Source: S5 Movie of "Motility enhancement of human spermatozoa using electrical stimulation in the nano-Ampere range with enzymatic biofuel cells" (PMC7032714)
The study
The authors place an enzymatic biofuel cell (glucose oxidase anode, bilirubin oxidase cathode) in a culture dish to pass nano-Ampere currents through the medium, and test how human sperm respond, using computer-assisted sperm analysis (CASA), staining and Western blot.

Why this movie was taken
It shows sperm from a semen sample with severe asthenozoospermia (poor motility) stimulated at 250 nA/cm². S4 Movie appears to be its unstimulated control. Single panel, positive phase contrast, 10× objective, no fluorescence. The coloured lines and circles are a CASA overlay: red tracks, blue tracks and yellow circles. The paper does not explain these colours; they probably mark progressive, non-progressive and immotile sperm, but this is unsure. Tracks are already drawn in the first frame, so they are not movement seen up to that moment. Scale bar 100 µm. Frame interval, clip duration and the stimulation time for this clip are not stated.

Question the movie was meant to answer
How do stimulated asthenozoospermic sperm move (how many move, along what kind of path, and how far) compared with unstimulated ones?

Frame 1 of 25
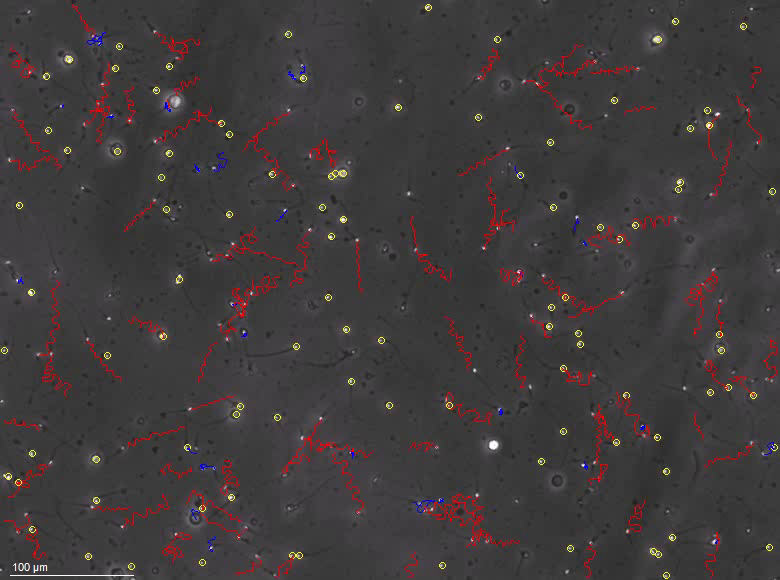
These are human sperm, each a cell built to swim: a compact head carrying the DNA, a midpiece packed with mitochondria, and a long flagellum. ATP from glycolysis and mitochondria drives dynein motors that slide the flagellum's microtubules and bend it. From other work, calcium entering through CatSper channels and bicarbonate-driven cAMP/PKA signalling set the beat's vigour and symmetry. In asthenozoospermia too few cells swim forward, through faults in flagellar structure, energy supply or signalling. The experiment asks whether a nano-Ampere current, here 250 nA/cm², gets such cells moving, perhaps by engaging ion channels upstream of the beat.

The sample is mixed. Phase contrast shows bright heads, some with faint dark tails, among larger round bodies that are probably other semen cells or debris. Many sperm carry circles without paths, probably scored immotile; a few have short, knotted tracks, suggesting beating without progress. Many others have tracks tens of micrometres long. The longest on the left spans about 90 µm, but two heads sit near its middle, so it may join two cells' routes. Most tracks zigzag, as expected when the head swings sideways with each beat, while a few are nearly straight. Because the tracks are already drawn, they give the analysis result, not movement seen so far. This frame alone cannot attribute the motility to the current.

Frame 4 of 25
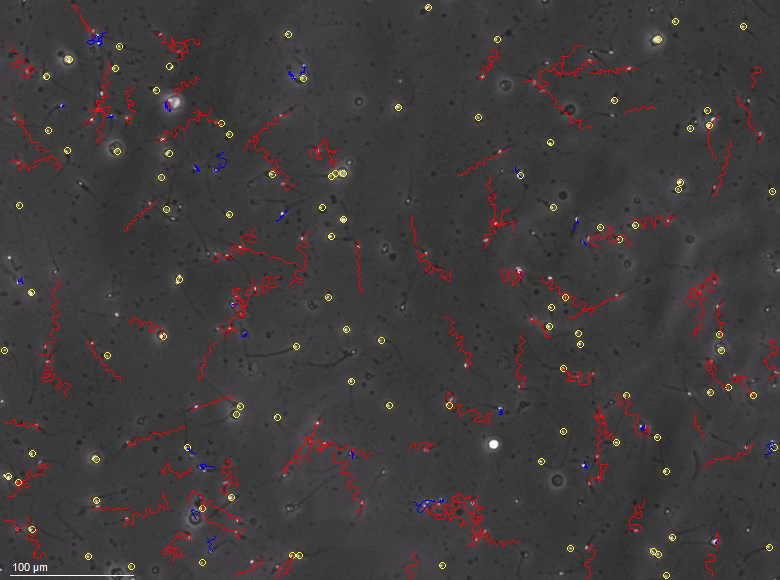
The motile sperm are propelling themselves, each head advancing about 5–8 µm, roughly a head length or a little more. Many heads that sat at one end of a track have moved inward along it, so the tracks show the routes these cells will take during the clip. Neighbouring cells head in different directions while circled sperm and the large round bodies stay put. That argues against fluid drift and shows no common pull along the current; the thrust must come from each cell's own flagellum.

Some heads step sideways as they advance, the recoil from tail bends driven by dynein. A few, such as one near the field's centre, change between bright and dim, elongated shapes, probably because the flattened head rolls or tilts.

The circled cells' stillness fits their being immotile, though it cannot distinguish dead sperm from live ones with a failed beat. A few untracked heads also shift, so the tracks probably undercount movers.

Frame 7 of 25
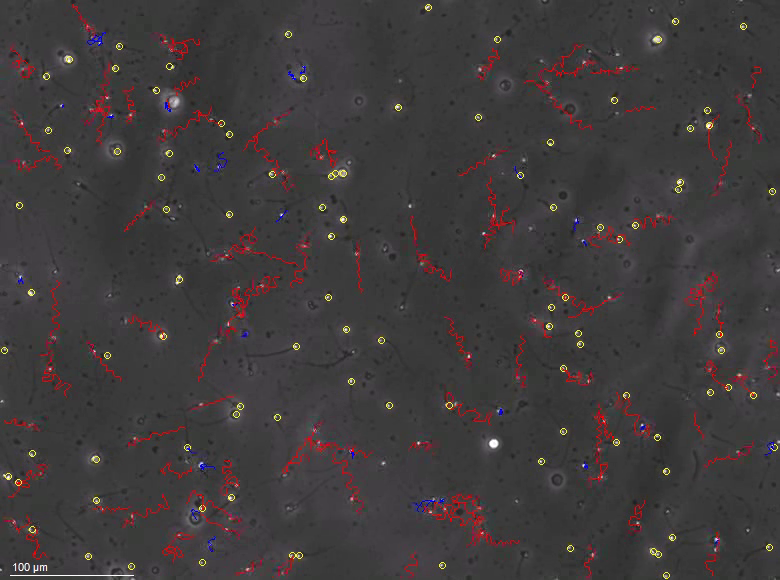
The motile sperm keep up their propulsion: most tracked heads advance another 5–10 µm, about as far as in the previous interval, still in divergent directions. Flagella holding that pace must be turning over ATP continuously at the dynein arms. No circled cell visibly starts to swim, so this stretch shows motility being sustained, not switched on.

Below the long-tailed, stationary sperm on the left, one head flips from bright and compact to dim and elongated, then back and back again, while moving about 7 µm. That repeat supports the earlier idea of a flattened head rolling, probably driven by a beat with an out-of-plane component, although sampling is too coarse to give its frequency. The blue-tracked cells gain little ground; weak or asymmetric beating, or a head stuck to the glass, could explain that.

One correction: that rolling sperm was untracked and has now reached the start of a drawn track, so not every untracked mover is missed by CASA.

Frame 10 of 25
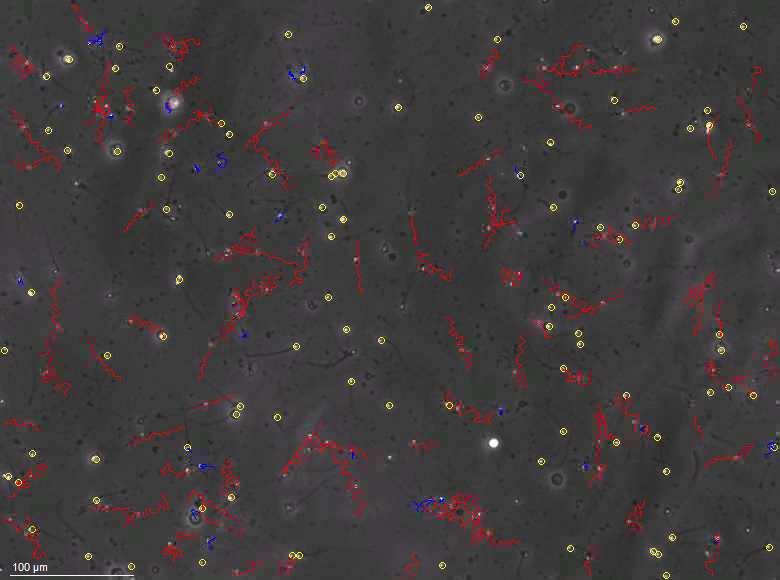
The motile sperm hold their speed: most tracked heads gain another 5–10 µm, about as in the last two intervals, so their flagella show no sign of flagging. What differs between cells is how well beating becomes net progress. A head on the long left-hand track and one on the arcing track right of centre each gain about 8–9 µm along fairly open paths. Between them and the centre, another head also moves, but on a track that loops back within a small area. In other work, symmetric beats give straighter paths and asymmetric ones curve them, and calcium-mobilising progesterone strengthens the turning of tethered human sperm (PMC5680276); that probably applies here, though the tails are not resolved.

An untracked head below centre goes bright, dim, then bright again while advancing about 7 µm, consistent with rolling. This one has no drawn track, so CASA does miss some movers.

Most circled cells remain still, but the circle does not guarantee it: one in the upper-left group has slipped about 3 µm further, to the edge of its circle. A weak or intermittent beat could do that, as could a push from fluid stirred by a neighbour. It is not sustained swimming, so the current is not visibly recruiting new swimmers.

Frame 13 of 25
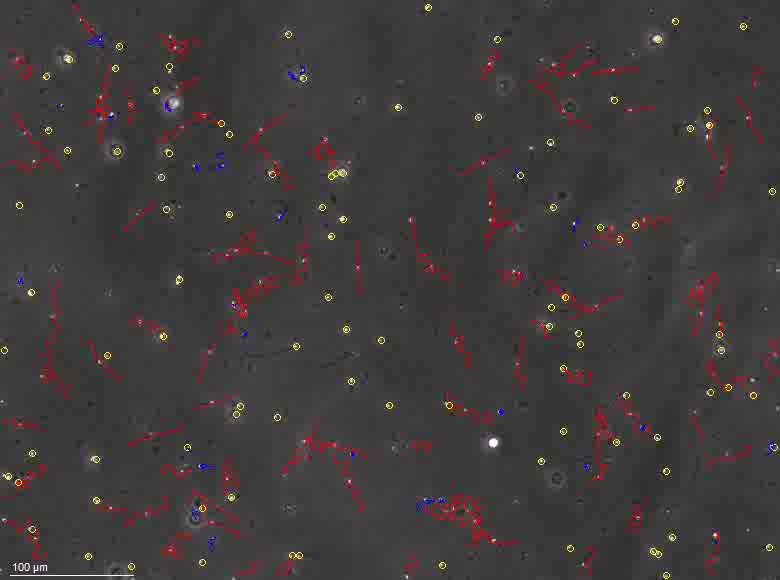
The motile sperm keep swimming at much the same pace: the head on the long left-hand track gains about 9 µm and the one on the straight central track about 6 µm. Their energy supply and dynein drive still show no sign of tiring.

The untracked head below centre advances about 9 µm more, dimming and brightening again on the way, which further supports rolling.

The circled sperm near the centre add something new. Two have resolved flagella, one extended and one gently curved, and both hold their shape until the tails blur in the latest frame, an effect of video compression rather than tail loss. A sperm merely glued down by its head would still lash its tail, so these look like failures of the beat itself. Lost ATP, an axonemal defect or death could each explain that, although compression can also hide slight bending of faint tails. The circled cell in the upper left slips just outside its circle and then settles, so even that movement does not grow into swimming.

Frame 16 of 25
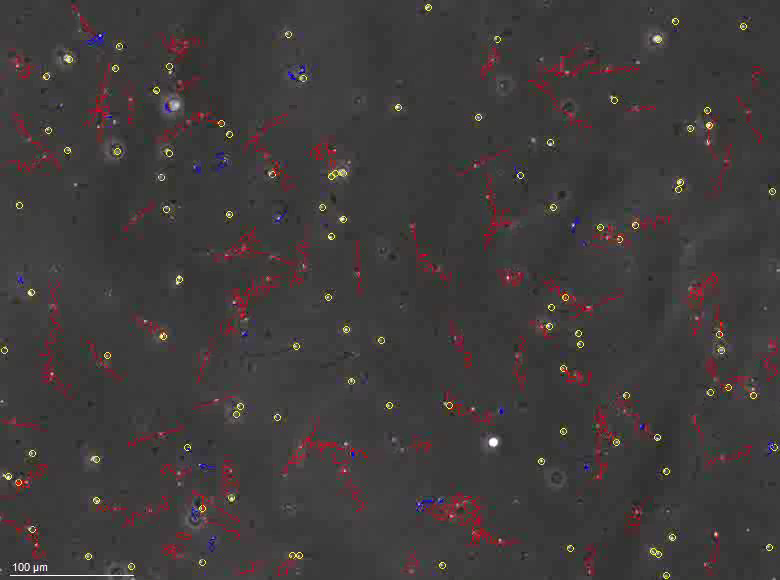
The motile sperm turn sideways bending into forward travel at an unchanged pace. One head on the long left-hand track climbs about 7–8 µm while stepping a few micrometres to one side and then back. Heads on the straighter paths gain about 5–7 µm with less swing. That is what thrust from alternating flagellar bends should produce: each bend pushes the head sideways, and the steps largely cancel to leave net progress.

By contrast, some blue-tracked sperm to the right of that group shift back and forth with little net gain. They probably still have working dynein but a weak or poorly coordinated beat, or a head stuck to the glass.

An untracked head above and right of centre fades and reappears about 6 µm on; rolling fits, as would briefly leaving focus.

Most circled sperm stay put and none sets off swimming. Compression has erased most of their tails, so this stretch cannot test whether the flagella near the centre bend; the case for beat failure rests on the frames before the blur. The current still recruits no visible new swimmers.

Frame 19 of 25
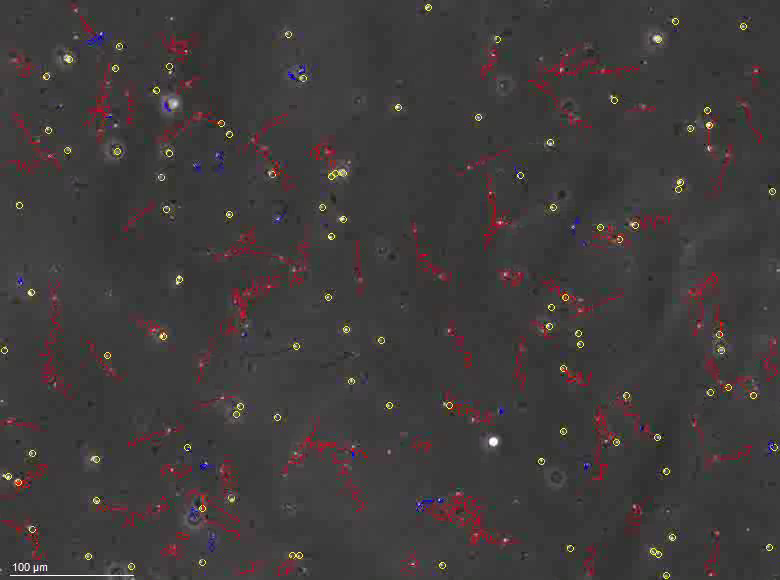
The motile sperm sustain their self-driven swimming, with most clear movers advancing about 4–7 µm and the fastest more. On the long left-hand track, one head climbs about 8–9 µm while a second, lower head moves a similar distance downward, so the track combines two cells' paths. Opposite travel so close together further weakens drift or a common electrical pull as the cause.

Just to their right, another swimmer gains about 9–10 µm as it passes within roughly 9–12 µm of a circled, sperm-sized head, which stays put. The two therefore share the same local medium, and presumably much the same current, yet only one swims. Their difference is more likely intrinsic, such as axonemal structure, ATP supply or viability, or adhesion of the circled cell.

Several heads dim or brighten as they travel, again consistent with rolling or focus changes. No circled sperm sets off swimming, but the tails near the centre are too degraded by compression to show whether they bend.

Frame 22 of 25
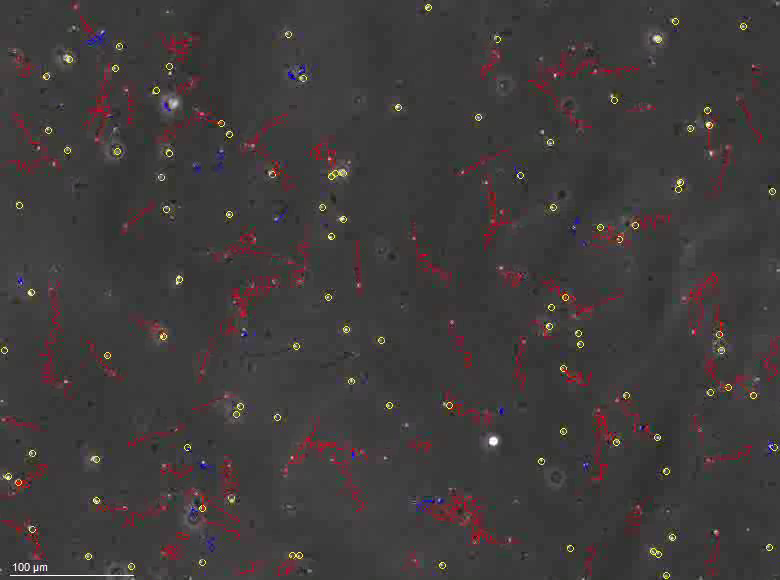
The motile sperm keep swimming on their own thrust, most gaining about 4–7 µm and some up to 10 µm. Left of centre, one head travels about 8 µm toward a second, which swims off by roughly 10 µm at an angle to it. The second makes alternating forward and sideways steps, the zigzag expected when flagellar bends swing the head, and the close pass neither stops nor visibly deflects either cell.

Of two untracked sperm below centre, one brightens from a dim shape while advancing several micrometres, again fitting rolling or a focus change. The other barely moves at first, then shifts about 6 µm. This is probably the head swing caught at different phases, not a burst of energy: tethered human sperm have been measured beating about 20 times a second (PMC5680276), probably too fast to follow here.

Most circled sperm stay put, although a second one in the upper-left group slips about 2 µm to the edge of its circle, too little to call swimming. Tail bending in the still cells near the centre can no longer be judged. The current still starts no visible new swimmers, and this clip alone cannot show its effect on the cells already swimming.

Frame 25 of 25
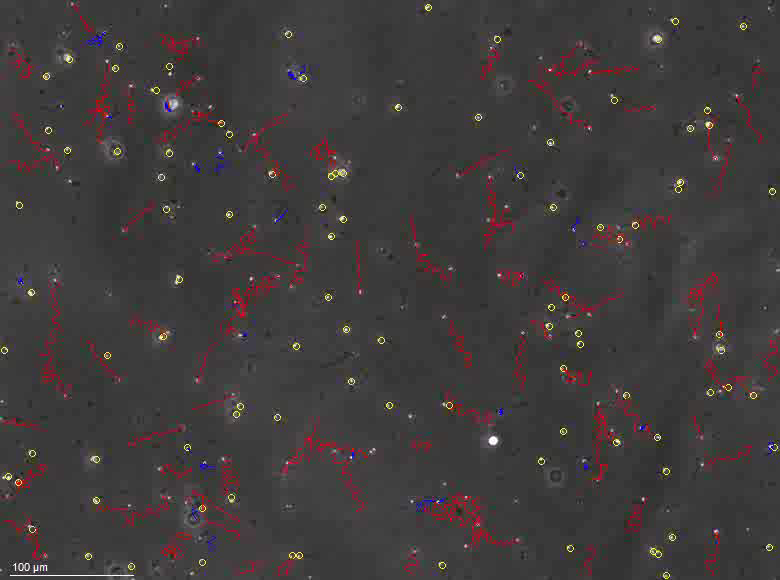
The motile sperm finish the clip still swimming, most clear movers gaining about 5–7 µm again. The heads on the straight central track and several other open tracks have now reached their far ends, confirming that the lines map this clip's journeys.

Right of centre, another swimmer dims, then brightens roughly 7–8 µm on, just beyond the end of its line. Its line probably ends early because tracking lost it when rolling or a focus change dimmed the head, so some track lengths may underestimate swimming. Below centre, an untracked sperm moves about 11 µm toward another that appears to be coming its way, and their heads finish only about 3–4 µm apart, unless the paired spots are one head split by compression.

No circled sperm sets off swimming, though the second slipping head in the upper left now lies just outside its circle. Dynein-driven thrust therefore persists in some cells beside others that stay still or barely shift. The current may have helped these swimmers earlier, but only the unstimulated control can test that.

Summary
Each sperm swims when dynein motors, fuelled by ATP, slide flagellar microtubules and bend the tail; from other work, calcium and cAMP signalling tune the beat. Times are frame numbers, because the interval is not stated.

By frame 4, many heads had moved along the drawn tracks. Through frame 25, clear movers gained a median of about 6 µm per three frames without slowing. Those followed throughout mostly ended about 30–50 µm from their starts, the farthest near 60 µm, showing sustained thrust. Neighbours swam in different directions, even oppositely on one left-hand track that joins two cells' paths (frame 19), which argues against drift. Sideways steps fit recoil from alternating bends; bright-dim changes fit rolling or focus changes. Some cells shifted with little net progress. Most circled cells stayed still; a few slipped about 3–6 µm out of their circles (one around frames 7–11, another around frames 19–25), but none went on to swim. The current's action, if any, preceded the clip or was too subtle to see.

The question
The movie answers this partly. It describes the stimulated sperm well: dozens swim beside dozens of still circled objects, mostly along zigzag paths, some nearly straight and some looping. Frames 1, 7, 13, 19 and 25 together show this.

The unstimulated S4 clip looks much the same. The same tracking finds 54 clear swimmers here and 57 in S4, median net travel of about 42 and 41 µm for those followed throughout, and a similar pace (about 6 µm per three frames in both). S4 carries somewhat more circles, so the moving fraction may be slightly higher here, but with one field of each that could be chance. These two clips therefore show no clear gain in the number of swimmers, their pace or their reach. Nor does either look nearly immotile, as severe asthenozoospermia might suggest. A before-and-after view of the same cells, and many fields, would be needed. Exact fractions are unreliable: CASA misses some swimmers, probably truncates some tracks and circles some round bodies. Speeds per second cannot be calculated.

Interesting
1. Swimmers and still sperm share the same medium (frame 19), and two tails near the centre showed no clear bending up to frame 12, after which compression hides them. If stimulation helps at all, it may help only cells with intact axonemes and viable membranes. The heads' stillness is fairly sure; the cause is a guess. Test: viability and ATP staining, electron microscopy, and following individual cells before and during current.

2. Several heads alternate bright and dim while advancing (frames 7, 13 and 25), suggesting that they roll, with an out-of-plane beat. In bull sperm, rolling is read from such head-light changes under phase contrast and lets an asymmetric beat still give forward progress (PMC8387022). Moderately sure here, though focus changes and compression could contribute. Test: high-speed, high-magnification or holographic imaging, with and without current.

3. Swimmers share no obvious heading: the directions of 54 movers nearly cancel. Any action of the current is therefore more likely through beat physiology than steering. Fairly sure that no strong alignment occurs; a weak bias could be missed, and the field direction is unknown. Test: compare headings with known electrode orientation, reverse polarity, and image calcium with and without CatSper inhibition.

